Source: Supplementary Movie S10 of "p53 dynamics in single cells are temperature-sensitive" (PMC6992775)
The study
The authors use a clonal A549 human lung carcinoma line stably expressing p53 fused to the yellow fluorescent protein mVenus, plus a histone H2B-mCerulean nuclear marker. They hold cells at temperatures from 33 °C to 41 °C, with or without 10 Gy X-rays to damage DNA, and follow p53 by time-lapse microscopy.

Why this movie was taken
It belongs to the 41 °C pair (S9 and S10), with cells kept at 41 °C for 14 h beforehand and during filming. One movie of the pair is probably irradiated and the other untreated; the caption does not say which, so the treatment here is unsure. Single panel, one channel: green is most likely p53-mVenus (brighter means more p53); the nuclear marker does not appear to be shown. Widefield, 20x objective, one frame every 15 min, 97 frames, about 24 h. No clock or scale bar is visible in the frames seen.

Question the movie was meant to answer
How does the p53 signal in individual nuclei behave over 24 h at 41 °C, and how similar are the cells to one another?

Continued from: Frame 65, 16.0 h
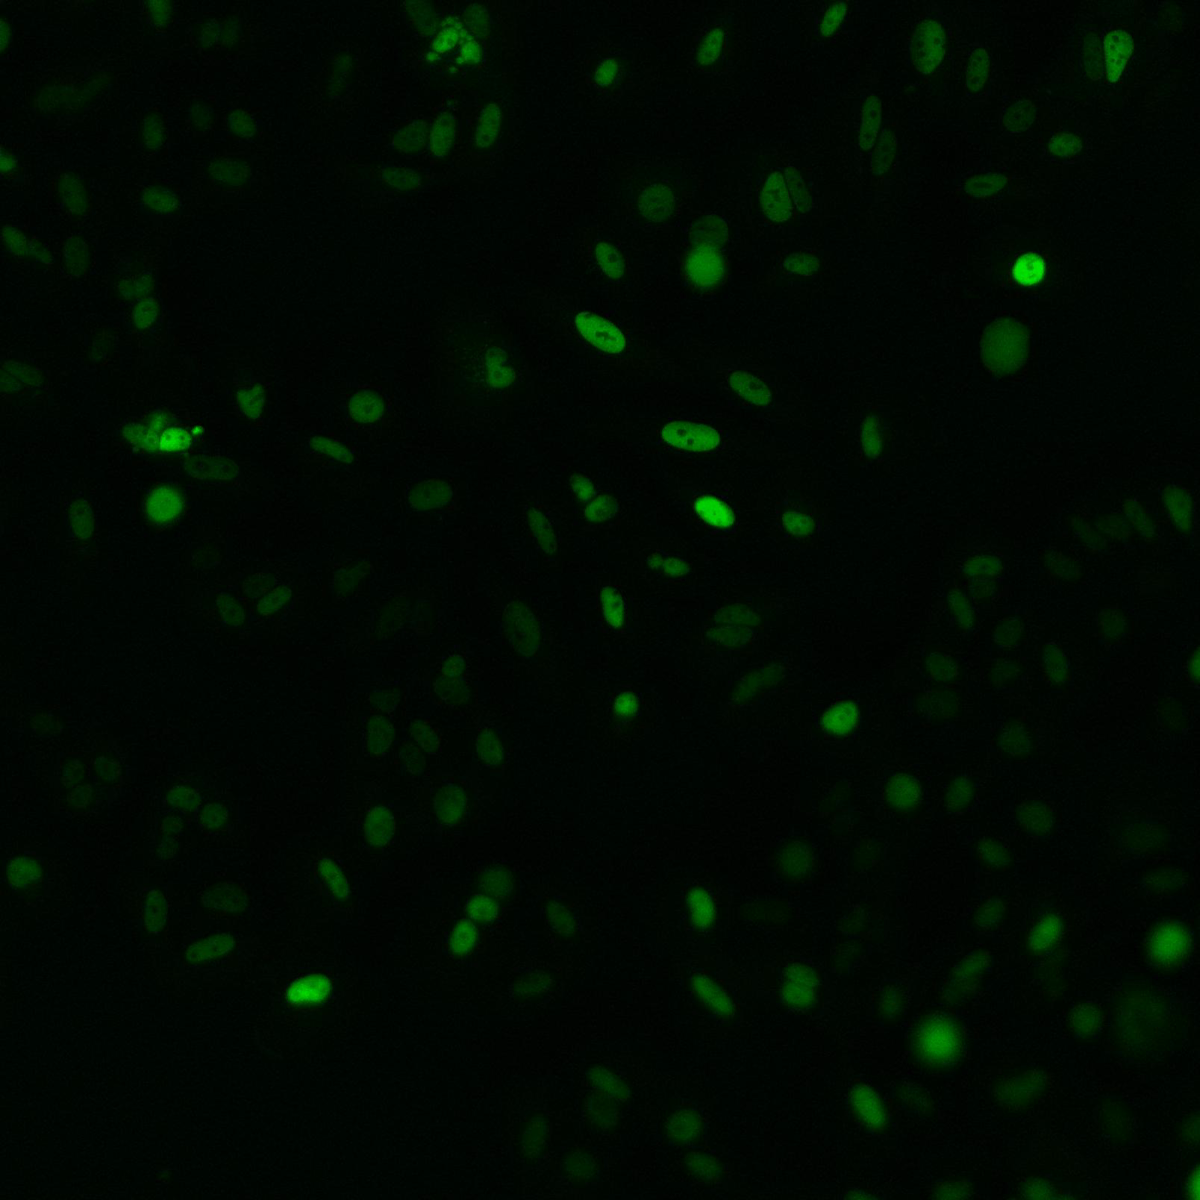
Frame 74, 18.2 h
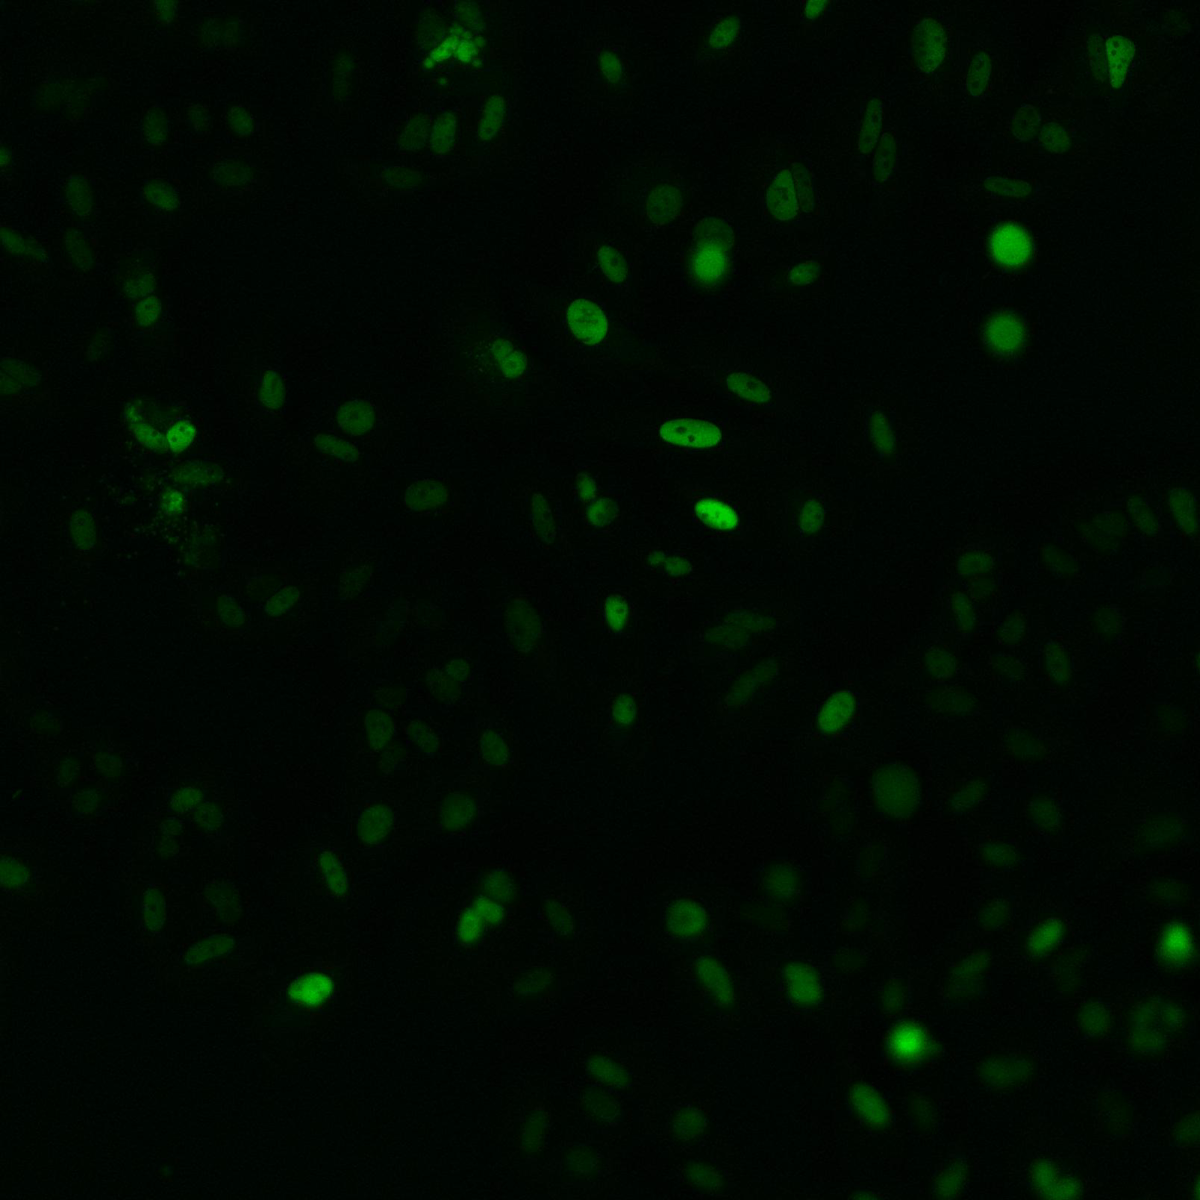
Mitotic arrest is now producing further death and probable slippage, while the interphase cells go on slowly losing p53. The left-hand mitotic cell is a smooth sphere at 16.0 h, has a blebbed, knobbly surface at 16.8 and 17.0 h, and by 17.5 h has broken into a remnant and scattered specks. Blebbing began about 5 h after envelope breakdown. This fits apoptosis directly from mitosis, as in the first left-hand death.

The broad lower-right cell now shows p53-mVenus in several lobes around a dark centre, supporting mitotic exit without division and re-import into multiple nuclei. The lower-edge cell that left mitosis at 11.8 h holds two bright touching lobes, so it may be binucleate.

The very bright cell beside the open gap also loses its compact nucleus between 16.2 and 16.5 h, spreading its signal through an enlarged outline and rounding by 17.5 h; even very high p53 does not prevent mitotic entry. Its rounded partner and the central mitotic cell, after about 2.5 and 4 h, remain undivided. Another lower-right nucleus breaks down at about 17.8 h.

Most other nuclei soften further, the typical one to little more than half its crest, without any synchronous pulse.

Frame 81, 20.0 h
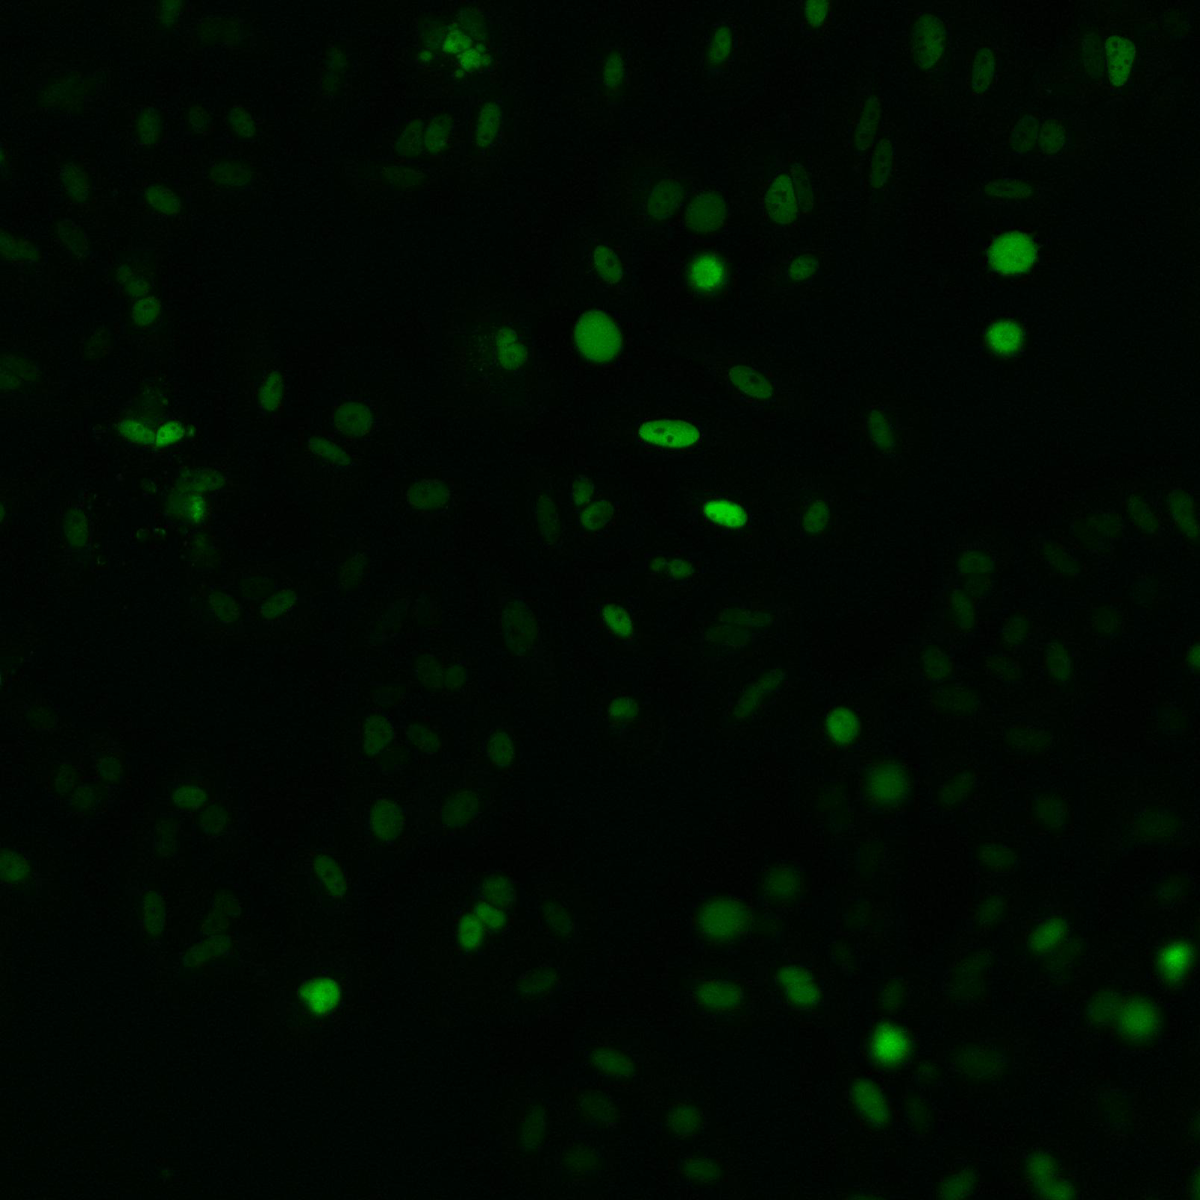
Mitotic entry with raised p53 continues, and arrest keeps building up. In the central group, a bright nucleus with clear nucleolar gaps at 18.8 h releases its p53-mVenus through a spindle-shaped cell by 19.0 h, showing envelope breakdown, and the cell rounds by 20.0 h. A nucleus in the lower middle does so at 18.8 h and one just above the central group probably follows at about 19.5 h, while the lower-right cell that broke down at about 17.8 h has rounded up, supporting that reading.

The earlier central mitotic cell is still undivided nearly 6 h after breakdown and has contracted to a bright core with a hazy rim. Both cells beside the open gap also remain single; one has shrunk and brightened, the other has small rim projections. Similar contraction preceded the first death, but blebbing is not yet certain.

The lobed lower-right cell pulls together abruptly between 18.5 and 18.8 h into one round, blurred body that then brightens. It has contracted and lifted, perhaps to die or to round up again; this does not undo the separate lobes seen before. Interphase cells largely keep their rank, but their p53 is still drifting down, the typical nucleus now at about half its crest.

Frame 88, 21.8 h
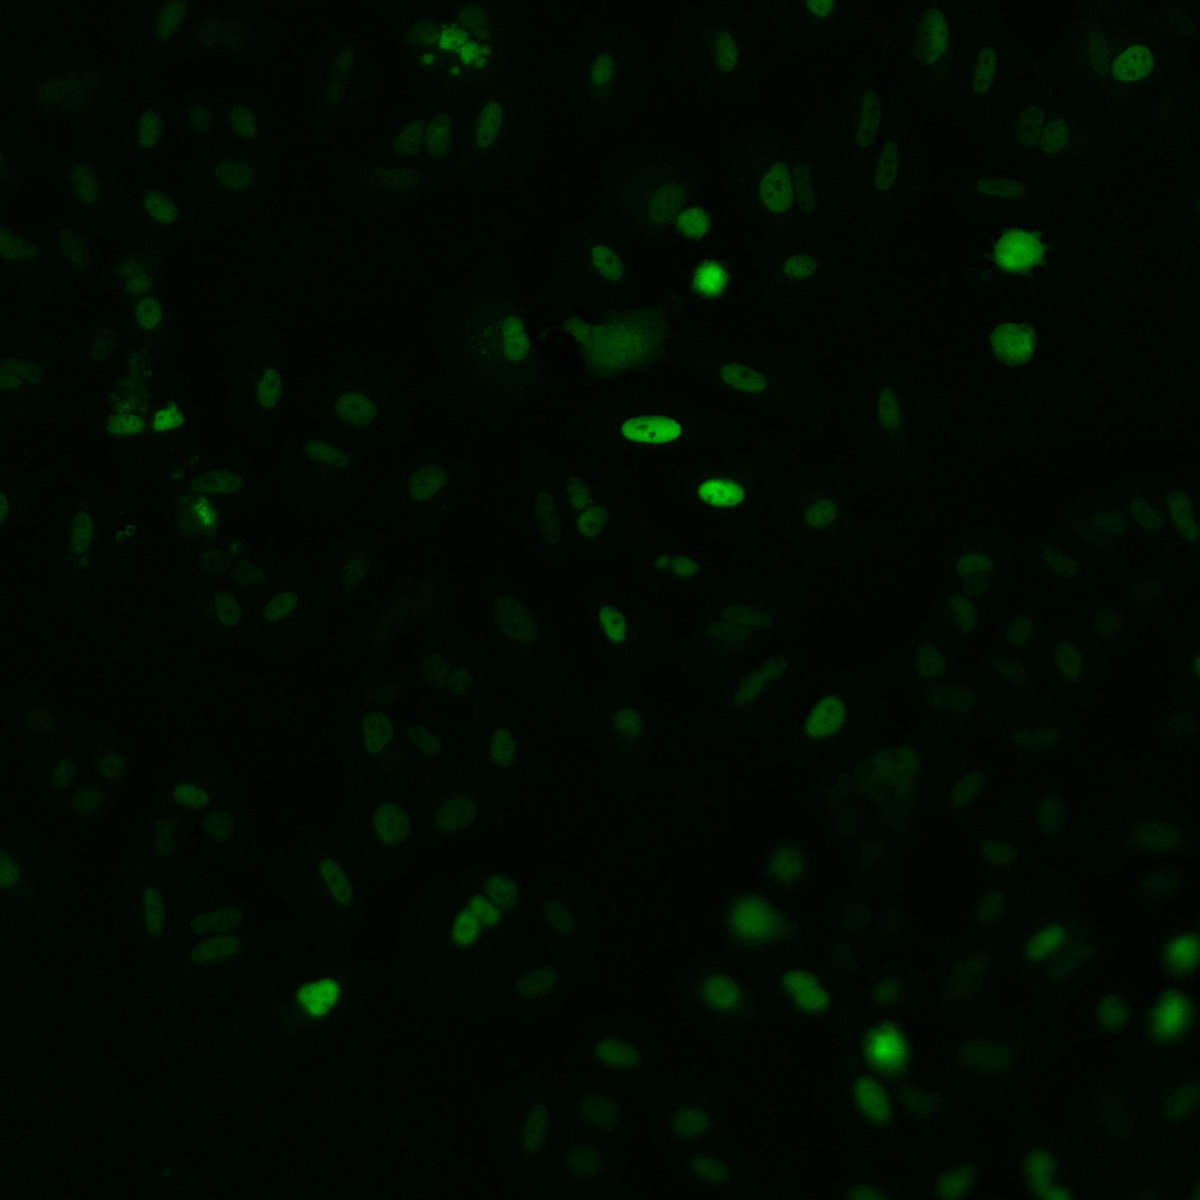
Cells keep leaving prolonged mitosis without visible division, so p53 is ending up in abnormal, probably polyploid cells. The central cell that lost its nuclear envelope at about 19.0 h stays spherical through 21.0 h, distorts at 21.2 h and flattens by 21.5 h, with p53-mVenus diffuse and no separate daughters. This resembles the earlier upper cell and fits slippage or failed cytokinesis. A rounded lower-right cell flattens by 20.2 h and now holds p53 in a patchy cluster, probably re-import into several nuclei.

The formerly lobed lower-right cell remains one bright, compact body and becomes oval by 21.8 h. Its interior is too blurred to tell a condensed dying cell from a cell with a re-gathered nucleus, so its fate stays open.

The nucleus above the central group rounds up, supporting mitosis. The older central arrest persists after 7.5 h. Beside the open gap, one cell's projections lengthen (retraction fibres or early blebbing), while its shrunken partner re-expands and turns patchy, possibly exiting. Most interphase nuclei are still fading slowly, while the two bright central ovals stand out more and more.

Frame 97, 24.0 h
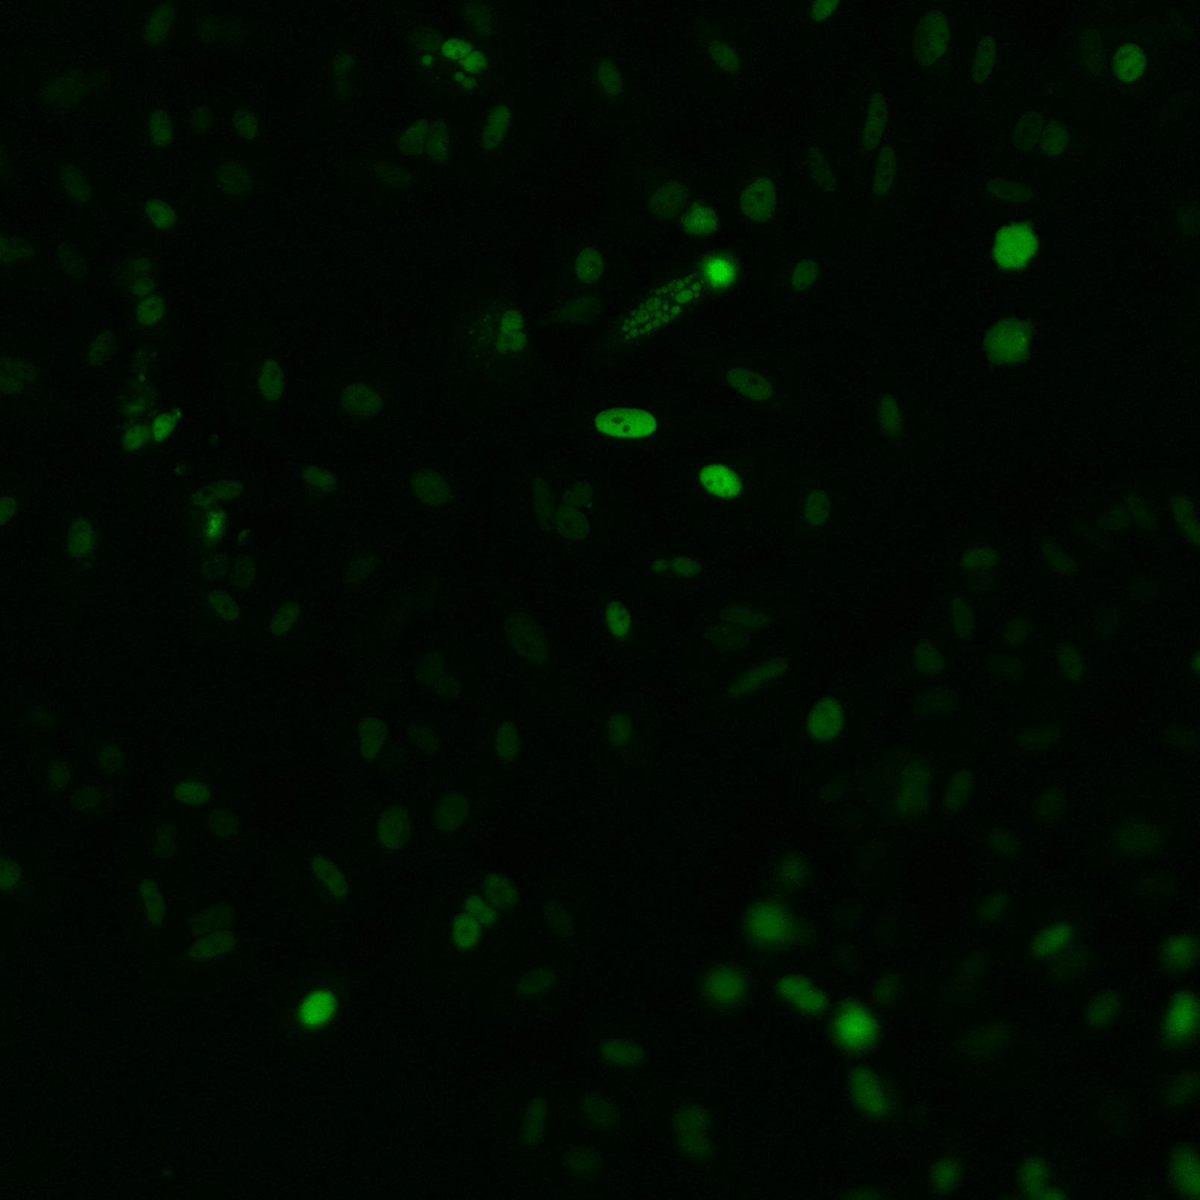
Mitotic slippage is now much the best reading for the central cell that flattened at about 21.5 h. Its diffuse p53-mVenus becomes mottled by 22.0 h, gathers into many small compartments by 22.5 h and stands out in dozens of them by 24.0 h. Envelopes have probably re-formed around scattered chromosomes, and these micronuclei are importing p53. Failed cytokinesis after normal segregation would more likely have left two main nuclei.

The older central arrest is still a single bright sphere nearly 10 h after envelope breakdown. Beside the open gap, one cell throws out large lobes by 22.5 h, then draws them in and is compact by 24.0 h, undivided. Its cortex contracted violently, but without fragmentation death is unproven. Its patchy partner stays single. Entry has not stopped either: a second lower-middle nucleus releases its p53 at 22.0 h and the cell rounds up and stays single.

Interphase nuclei end well below their crest, the typical one at somewhat under half, after a decline spread over half a day with ranks largely kept; no synchronous second pulse has appeared. A few bright nuclei barely fell, so simple uniform bleaching cannot account for the decline. One long excursion of p53 and defective mitosis could reflect irradiation, heat or both, so this movie alone does not settle the treatment.

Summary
P53 level reflects synthesis against Mdm2-driven destruction; DNA damage normally weakens Mdm2, and p53 then induces more of it. Here p53-mVenus climbs in nearly every nucleus from the start, about 3.5-fold to a broad crest at roughly 6 to 8 h. From about 10 h it declines slowly, to about two thirds of the crest at 14 h and just under half at 24 h, while a few nuclei stay bright. Slow restoration of p53 turnover could explain the fall. Bleaching may add to it but cannot be the whole cause, because some nuclei fell little or brightened late.

Cells caught in mitosis at the start divide within the first hour. From 6 h, cells with raised p53 enter mitosis and most stall for hours. Some die (blebbing from 10.2 h and again from 16.8 h). Others flatten undivided (9.2 and 21.5 h), and p53 then collects in multiple nuclear compartments, fitting slippage. Others remain rounded at 24.0 h. Checkpoint arrest is therefore incomplete.

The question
Largely answered. p53 makes one broad excursion: of about 100 nuclei followed nearly throughout, 86 show a single clear peak, half of them cresting between about 6 and 10 h. There are no synchronous repeated pulses. In contrast, a cooler and probably irradiated movie of the study crests at 2.5 to 3 h and again near 7 h. The cells share the slow course but differ in amplitude, and they diverge: the spread relative to the mean doubles from 0.0 to 24.0 h, as most fade and a few isolated nuclei stay bright. Ranks change little from one interval to the next.

The treatment is inferred, not seen. In two other consecutive pairs the even-numbered movie shows the synchronous damage-like pulse, so this one is probably irradiated. It also has well under half the mitotic entries of its 41 °C companion, as a partial checkpoint would give. The companion's p53 also rises about 3-fold by 6 h and then stays high, so the rise itself cannot be credited to X-rays. Early defocus exaggerates the rise, and display scaling between movies is unknown.

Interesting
1. High-p53 cells enter mitosis, then stall, die or exit undivided. The companion 41 °C movie shows even more rounded arrests and fragmented nuclei, so if it is untreated, heat is enough without X-rays. Yet the first mitoses here finish promptly after 14 h at 41 °C, so the defect seems to build up during filming, by cumulative heat, light or both. HSP70 is needed for mitotic centrosome maturation and bipolar spindles (PMC6511203), so its diversion by heat is a plausible but untested link. Tracking H2B and tubulin at 37 and 41 °C, with and without X-rays and at reduced light, would separate these; an Mps1 inhibitor would test dependence on the spindle checkpoint.

2. One central cell ends with p53 in dozens of compartments (24.0 h). These are probably import-competent micronuclei after slippage, meaning severe chromosome scattering; I am fairly confident, but vacuoles or p53 aggregates are possible. H2B and lamin B1 imaging, plus an import reporter, would decide.

3. A few isolated nuclei keep high p53 while most fade, and several bright, large nuclei precede mitotic entry. High p53 could mark G2 cells, heavier damage or weak Mdm2 induction. The persistence is visible; the link is tentative. Following a FUCCI reporter, 53BP1 foci and Mdm2 in the same cells, with p53 normalised to H2B, would test it.

